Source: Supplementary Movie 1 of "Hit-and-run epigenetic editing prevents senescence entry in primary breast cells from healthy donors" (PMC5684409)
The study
The authors transiently transfect primary human breast cells from healthy donors with dCas9 fused to DNA methyltransferase domains (dCas9 3A3L), plus guide RNAs, to add DNA methylation at the promoters of HIC1, RASSF1, PTEN and CDKN2A, and test what this does to the cells. dCas9 3A3LΔ is the catalytically inactive control.

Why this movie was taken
It is one of a pair comparing seeding densities. Donor 1 myoepithelial cells were transfected, magnetically sorted on day 2 and reseeded on day 10 in a 96-well plate. This is the high density (given as 3120 cells cm-1 ± 10%); Supplementary Movie 2 is the low density (780). The description says "3A3L or 3A3LΔ", so which construct these cells received is unsure. Single greyscale panel, IncuCyte ZOOM, 10x; no fluorescent marker is mentioned. One image per hour; printed clock from day 0, 0:00 to day 4, 22:00, apparently counted from the start of imaging. Scale bar 300 µm; field 1.70 x 1.27 mm.

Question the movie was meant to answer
How do the cells behave over time, in number, position and shape, when seeded at this density?

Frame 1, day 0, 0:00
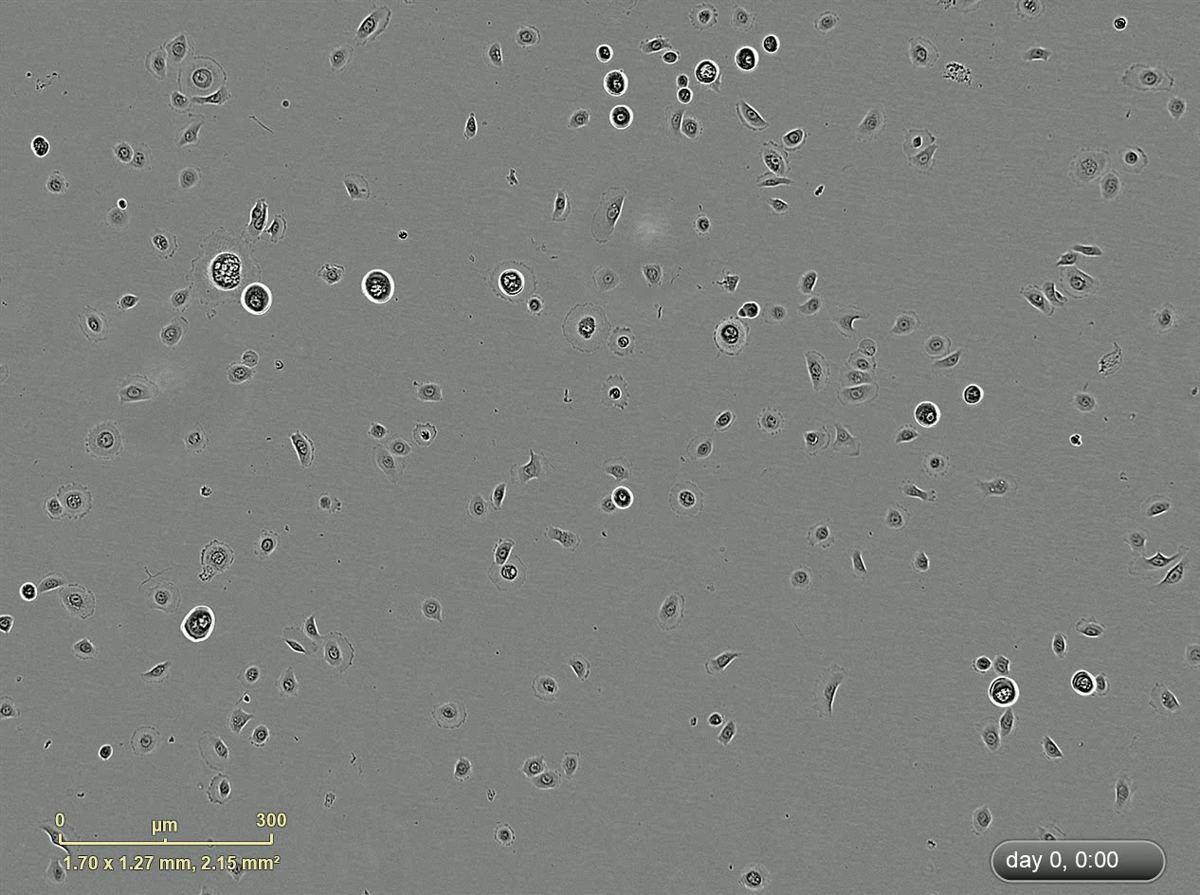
These are primary human myoepithelial cells, the contractile, basement-membrane-contacting layer around the breast's luminal cells. In culture they grip the substrate through integrins, spread by actin-driven protrusion, crawl and divide, but normal breast epithelial cells eventually slow and arrest, largely as p16, encoded by CDKN2A, restrains CDK4/6 and keeps RB active. The study asks whether methylation written transiently onto CDKN2A and three other growth-restraining promoters lets cells escape that limit. Because the construct here is uncertain, this movie alone can show how the cells behave at this density, but not what methylation does.

The cells are now settling after reseeding. Most have attached and are isolated or in twos to fours, with bare substrate between them, so few are constrained by neighbours. Many carry a thin, scalloped lamella all around the nucleus, indicating spreading without a chosen direction; others are already elongated or wedge-shaped, suggesting polarisation for migration. Scattered round, refractile cells could be unattached, entering mitosis or dying; a still frame cannot separate these. Size varies widely, and a few large cells with granular or vacuolated centres are perhaps stressed or approaching senescence. I count very roughly 150 cells, more than the roughly 67 expected if the stated density means cells per cm², so the local density or the unit needs caution.

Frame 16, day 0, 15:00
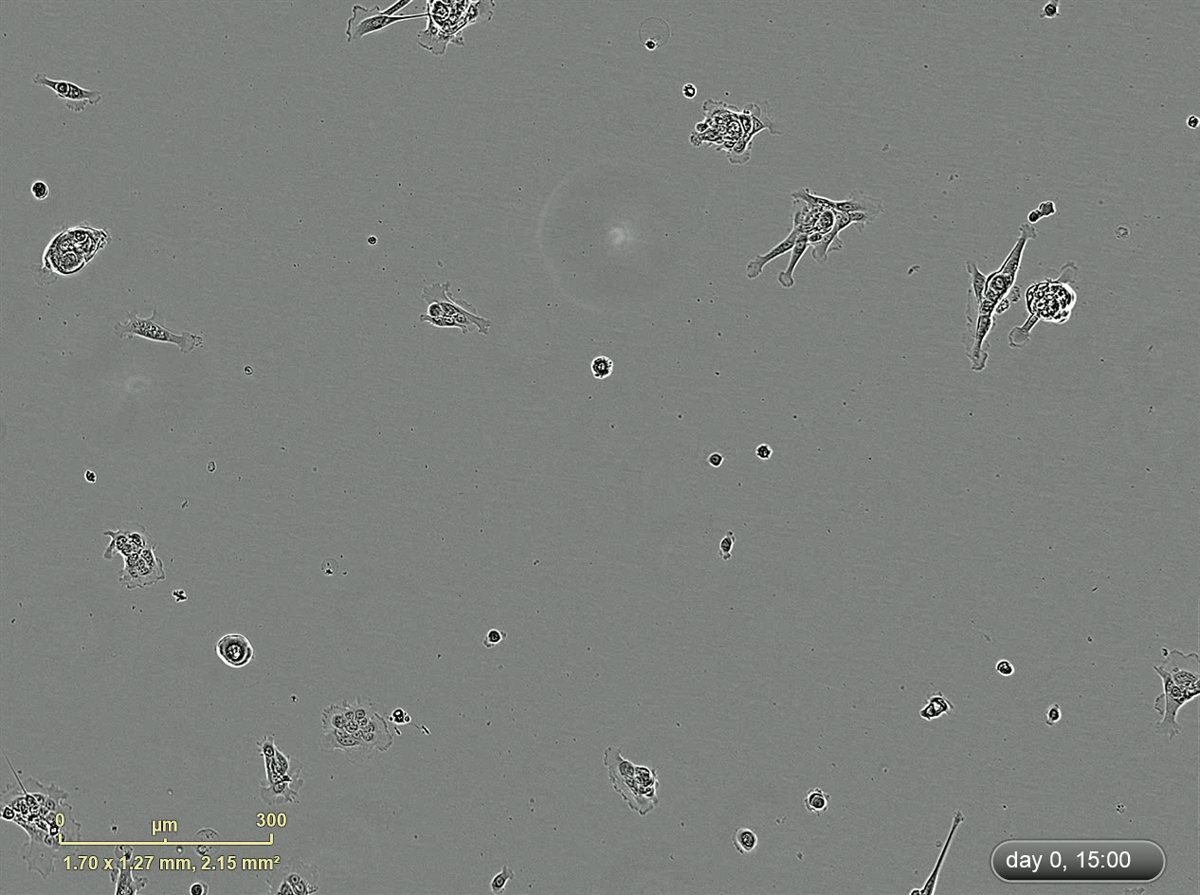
The cells have changed from scattered crawlers into cohesive clusters, so their footprint shrinks from roughly 16% of the field at 2:00 to about 6%, on a substrate that was mostly bare from the start. Within about 2 h many of the evenly spread cells polarise, becoming spindle-shaped or drawing out long tails, and join in short chains. By 8 h multicellular islands stand out, some gathered around a very large granular cell, and these later become fewer and more compact, some still with lamellae and protruding arms. Random crawling plus sticky collisions could explain this; attraction by secreted signals is possible. Myoepithelial cells are known to carry P-cadherin (PMC4254012), so probably cadherin junctions coupled to contractile actomyosin hold cells together more strongly than the substrate spreads them apart.

Some single cells probably die already. One dense round cell is a faint shell around dark remnants by 4:00–5:00, and another, rough-edged and shrunken at 7:00, is a shell by 13:00, as when apoptotic cells later lose membrane integrity (PMC10657445). Crowding in clusters, movement out of the field and detachment also lower the visible number, so it does not measure loss.

I see no clear division. One large refractile round cell flattens by 10:00 and is round again by 13:00, favouring unstable attachment over mitosis or death.

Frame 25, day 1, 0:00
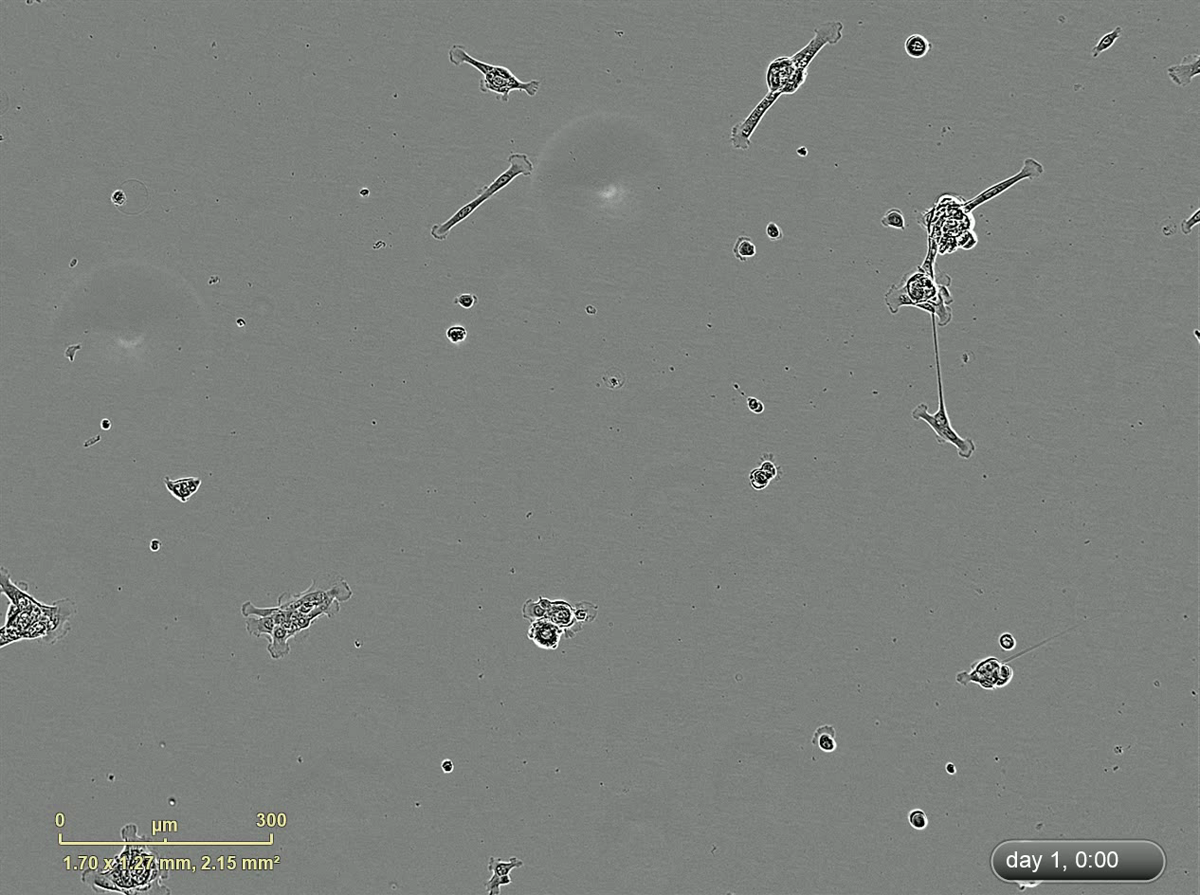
The islands are now fusing and tightening, while cells at their edges still pull outward. One compact island absorbs its elongated neighbour by 18:00. A nearby star-shaped island stretches out long arms with fan-like tips, and one arm meets the merged mass by about 20:00. The two bodies then draw from roughly 150 to 90 µm apart within 2 h and round up. This looks like arms gripping and pulling through actomyosin, with cadherin junctions passing the tension on, which favours contact and traction over long-range attraction, though crawling of whole islands also contributes.

Cohesion is not absolute, because arms can leave as whole cells. By 22:00 one side arm lies apart as a separate elongated cell, and by day 1, 0:00 the other side arm is gone too, with only small rounded cells near where both had been. Another cell, probably the former downward arm, has crawled away and spread a new front, still joined by a thin tether of about 140 µm, likely a stretched tail that has not released.

A small round cell below the islands erupts in blebs at 16:00 and then shrinks to a dense body trailing a beaded thread, probably by apoptosis, though no death marker is used. What is probably the same large round cell as before stays rounded for 9 h and ends beside a small cluster, too long for normal mitosis. I see no clear division.

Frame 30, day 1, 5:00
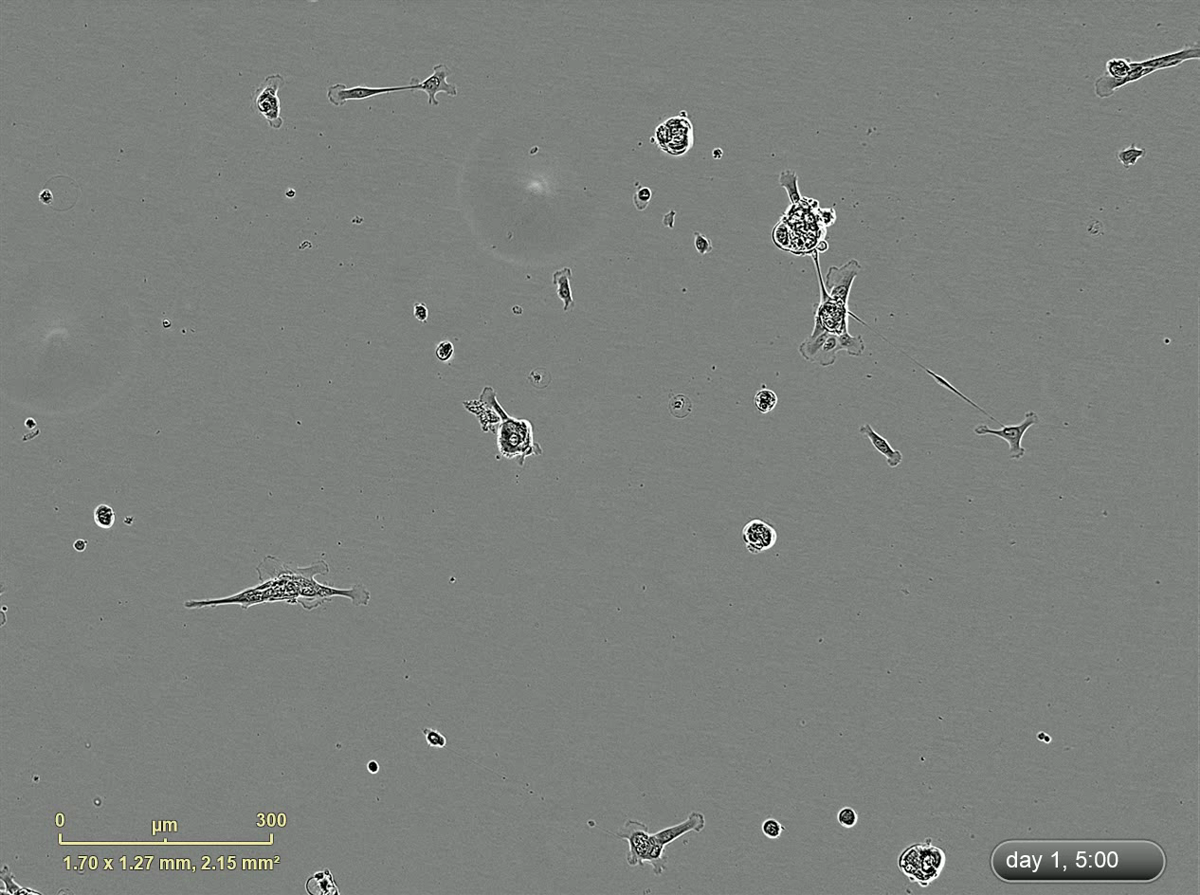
The islands are remodelling as anchored arms let go, and tension appears to redistribute through the cells that remain. Between 1:00 and 2:00 the two-armed island loses its upper arm and shifts almost 100 µm toward the lower one. That arm is then drawn out thin until the island is round and armless at 5:00; a small cell on the arm's former line may be its broken-off end. The neighbouring mass also loses an arm and jumps away from that side. Recoil under actomyosin tension fits, probably with failing integrin adhesions, though hourly frames hide the release itself.

That mass has not fused with its partner as I implied earlier: their centres separate from about 100 to 130 µm, leaving a thin strand. The departing tethered cell keeps crawling, stretching its link to about 260 µm until it is nearly or fully broken. At 5:00 the link carries a small spindle-shaped body, cytoplasm or a cell.

Elsewhere, one island elongates without separating, while a small cluster, probably carrying the long-lived round cell, puts out arms and travels about 270 µm. The cell that blebbed at day 0, 16:00 swells on one side and becomes a faint shell by 2:00, the order expected when apoptosis ends in membrane rupture. The field shifts at 5:00, so edge losses are not death. I see no clear division.

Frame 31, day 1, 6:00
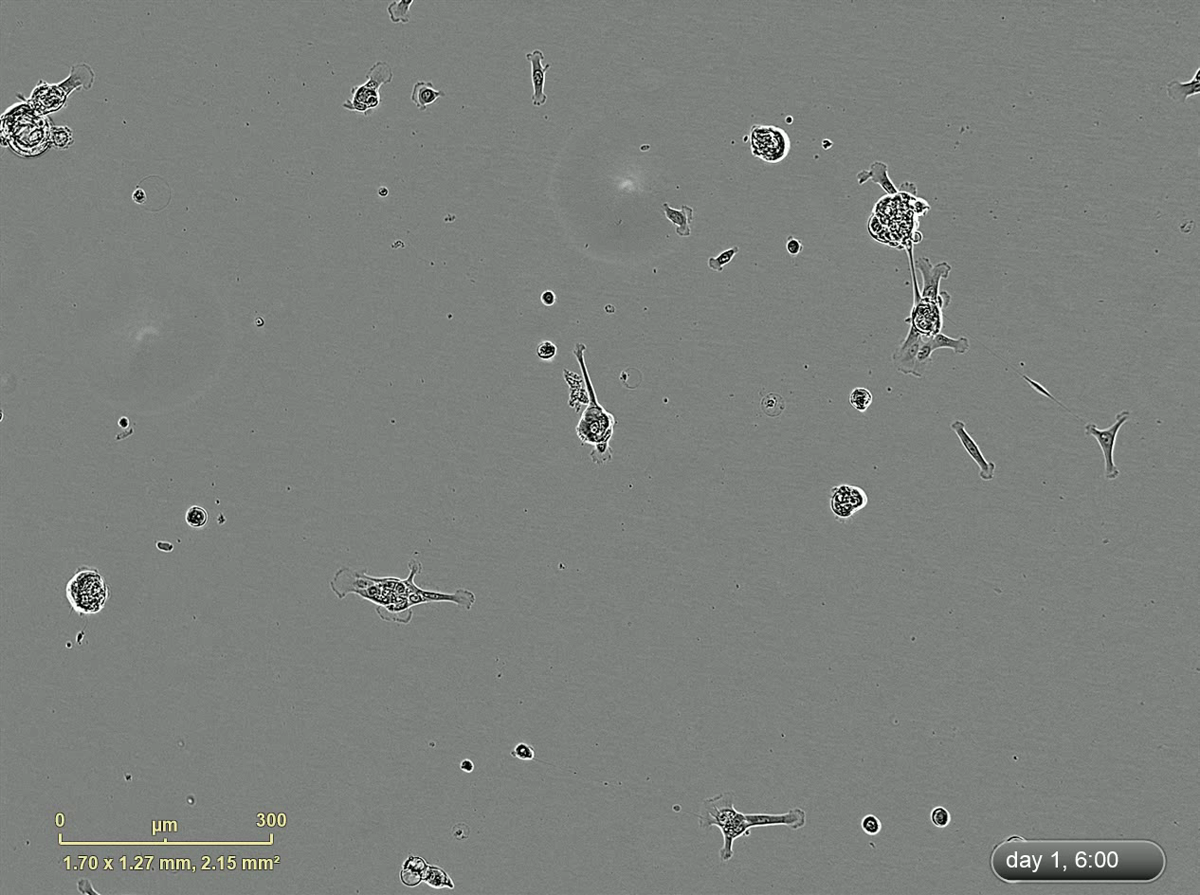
Single cells and islands are now behaving differently: loose cells break away and crawl far, while islands reshape around held positions. The departing cell's tether has lost its visible link to the island. The remaining strand has barely recoiled, so it probably stays stuck to the substrate or resists slowly rather than snapping back. Near the upper edge, two cells still joined by a thin process at 5:00 are now separate and about 155 µm apart. They could be parting neighbours or earlier siblings, and I saw no division. Two other single cells appear to have travelled roughly 90–100 µm, though I cannot match them individually.

One island drives an arm about 55 µm outward while its body follows by about 25 µm, as expected if the tip grips and contraction pulls. Another withdraws a long arm by about 80 µm and spreads a broad lamella there. The mass and its partner stay about 140 µm apart, still strand-linked.

The field has shifted back, so masses at its edge are re-entering, not growing.

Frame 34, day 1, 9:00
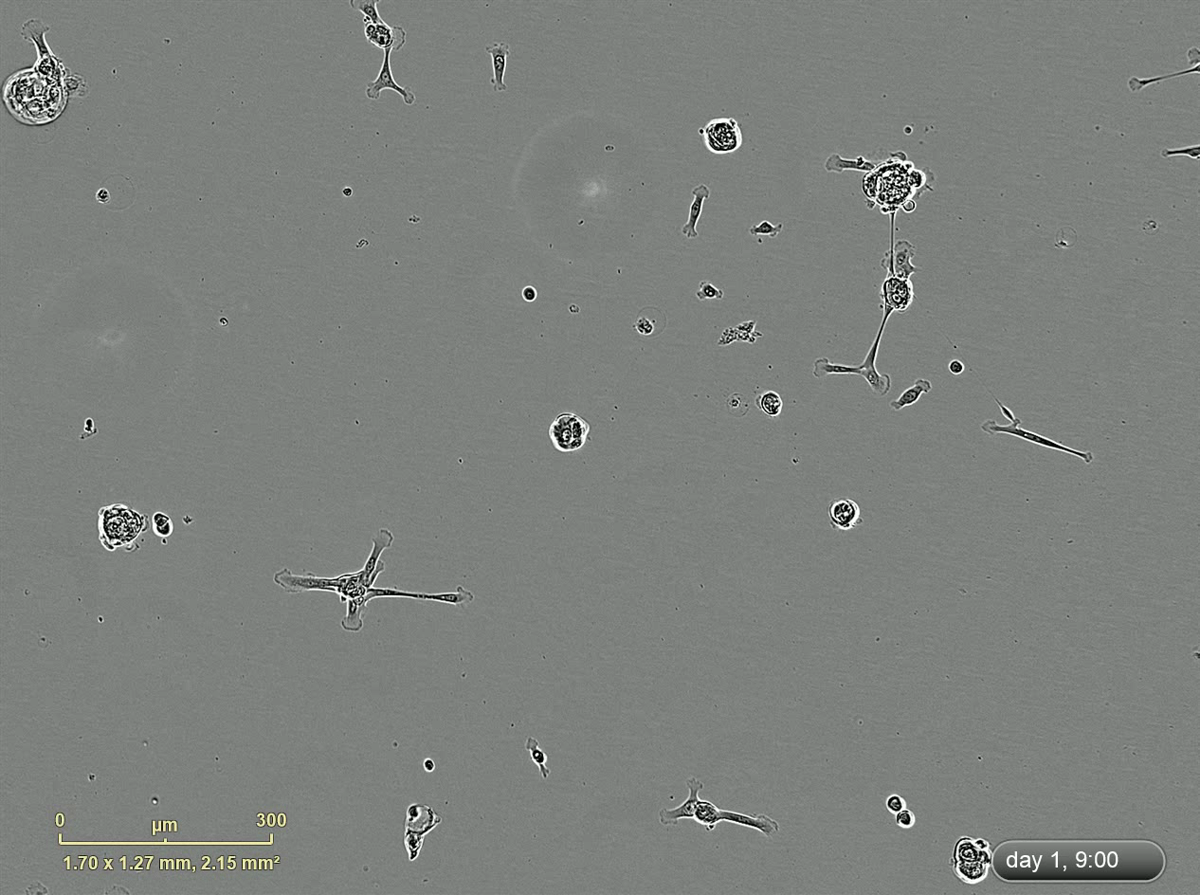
Cell–cell links are being broken and made in the same few hours, so the cultures keep reorganising rather than simply clumping. In the strand-linked partner, the broad lower lamella becomes two legs by 7:00, then one thin stalk carrying spread cells at its end. By 9:00 a crawling cell lies beside that stalk. It may have pulled free, as if front-cell traction exceeded junction strength, or be the loose cell already there at 7:00, briefly joined. A four-armed island likewise stretches from about 205 to 280 µm, while another withdraws its arm and rounds up, suggesting that contraction wins once adhesions fail.

Meanwhile, a cluster near the upper edge reaches a loose cell and links to it. A compact island travels about 135 µm to a stationary round cell without visible protrusions. Two round cells move from about 95 to 25 µm apart, so their pairing is not division.

Swelling also appears. From 7:00 a small body near the lower edge carries a clear, thin-walled dome, and by 8:00 a large round mass in the upper left has a clear crescent under its outline. Failed volume control in injured cells or fluid sealed inside a clump could do this.

The departed cell was not leaving steadily: it elongates back alongside its shortened tether remnant.

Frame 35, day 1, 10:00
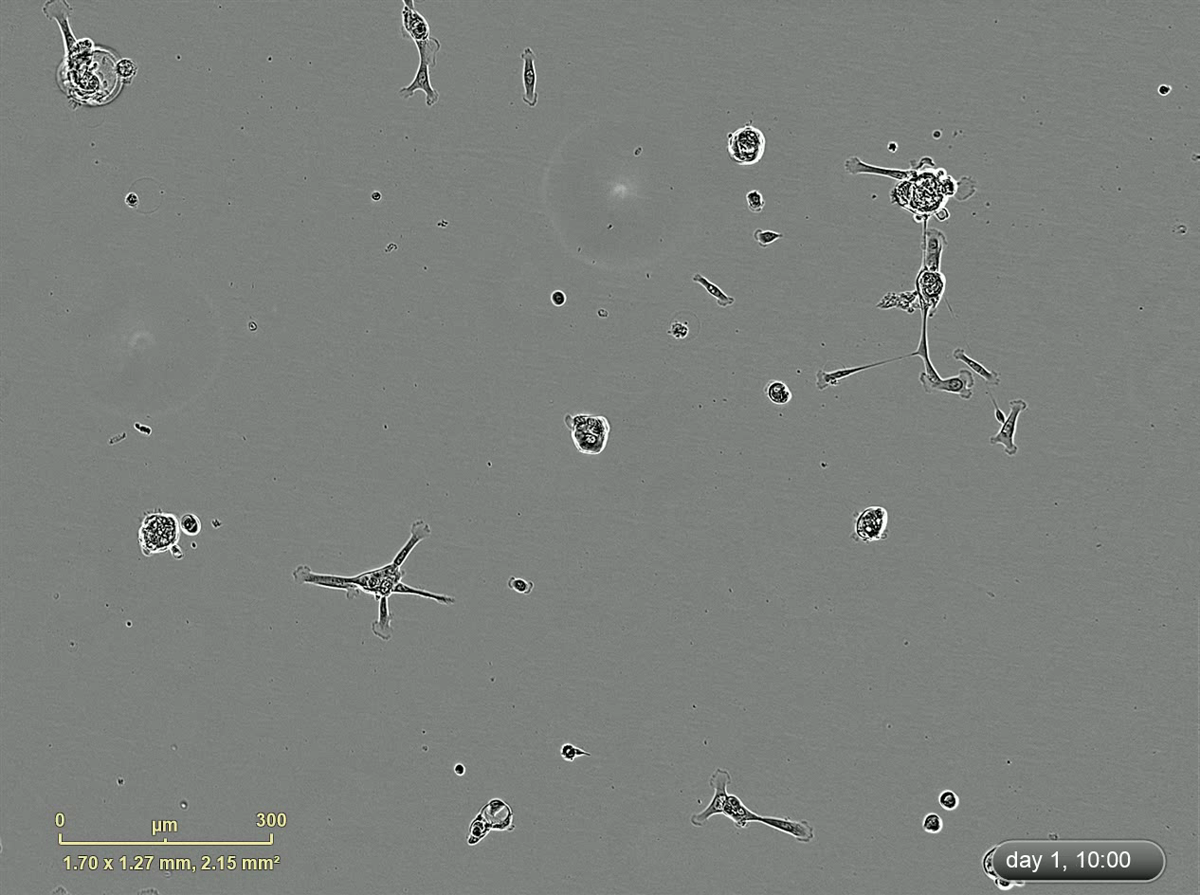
The cell chain is now caught in a tug-of-war between its own leading cells. At the partner's lower stalk, one end cell crawls about 40 µm outward, stretching its arm from about 70 to 145 µm with a thin trailing link. The other end now reaches the opposite way, perhaps because the nearby loose cell has joined it. The fork shifts toward that side, as a tensed junction should, while a spread cell climbs the upper strand toward the mass.

In the four-armed island, one arm shortens by about 65 µm, and a small separate cell appears just beyond its former tip, probably one that broke free. A compact island flattens and sends out a small lamella, so rounding is reversible.

The departed cell withdraws its far end and shortens from about 160 to 75 µm. Its presumed tether remnant appears to shift about 55 µm, which weakens my idea that it is stuck down. The paired round cells drift apart. I see no clear division.

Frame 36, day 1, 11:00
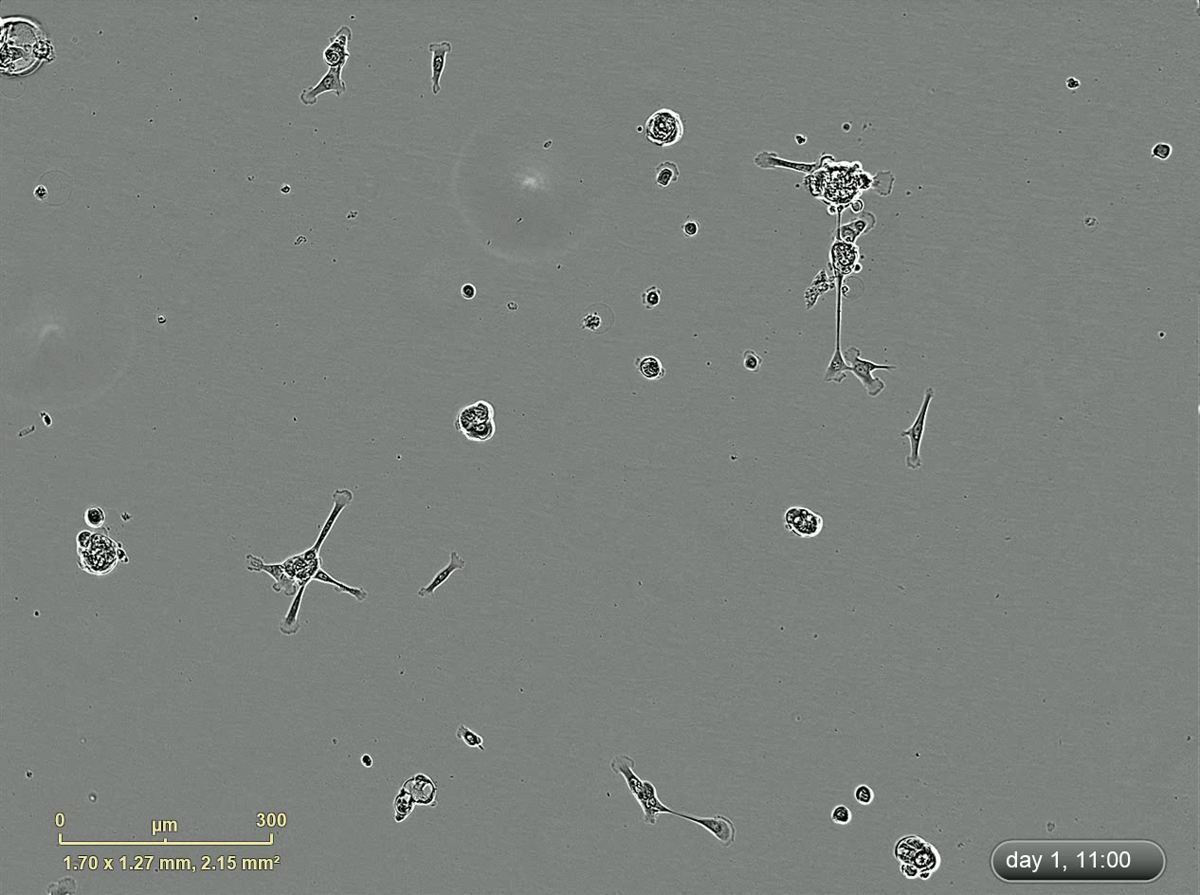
The tug-of-war ends as one leading cell apparently breaks from the chain, and the chain's tension resolves along its remaining axis. The arm that spanned about 145 µm has no visible link; its cell is probably the compact body now lying just inside its former tip. Relieved of that side pull, the kinked stalk straightens, and the partner moves about 30 µm toward the mass, as expected if the upper strand is contractile. The opposite anchor holds, so the stalk lengthens and thins. A star-shaped cell now touches that anchor, probably the neighbouring loose spindle joining.

The departed cell lengthens again from about 75 to 110 µm, with a short spike on the side where the presumed tether remnant touched it at 10:00. No separate remnant can be seen there now, so the cell has probably drawn it back in or covered it. The small cell beside the four-armed island also elongates, to about 80 µm, so compact and stretched states look reversible. That island withdraws one arm by about 55 µm while extending another by about 40 µm. I see no clear division.

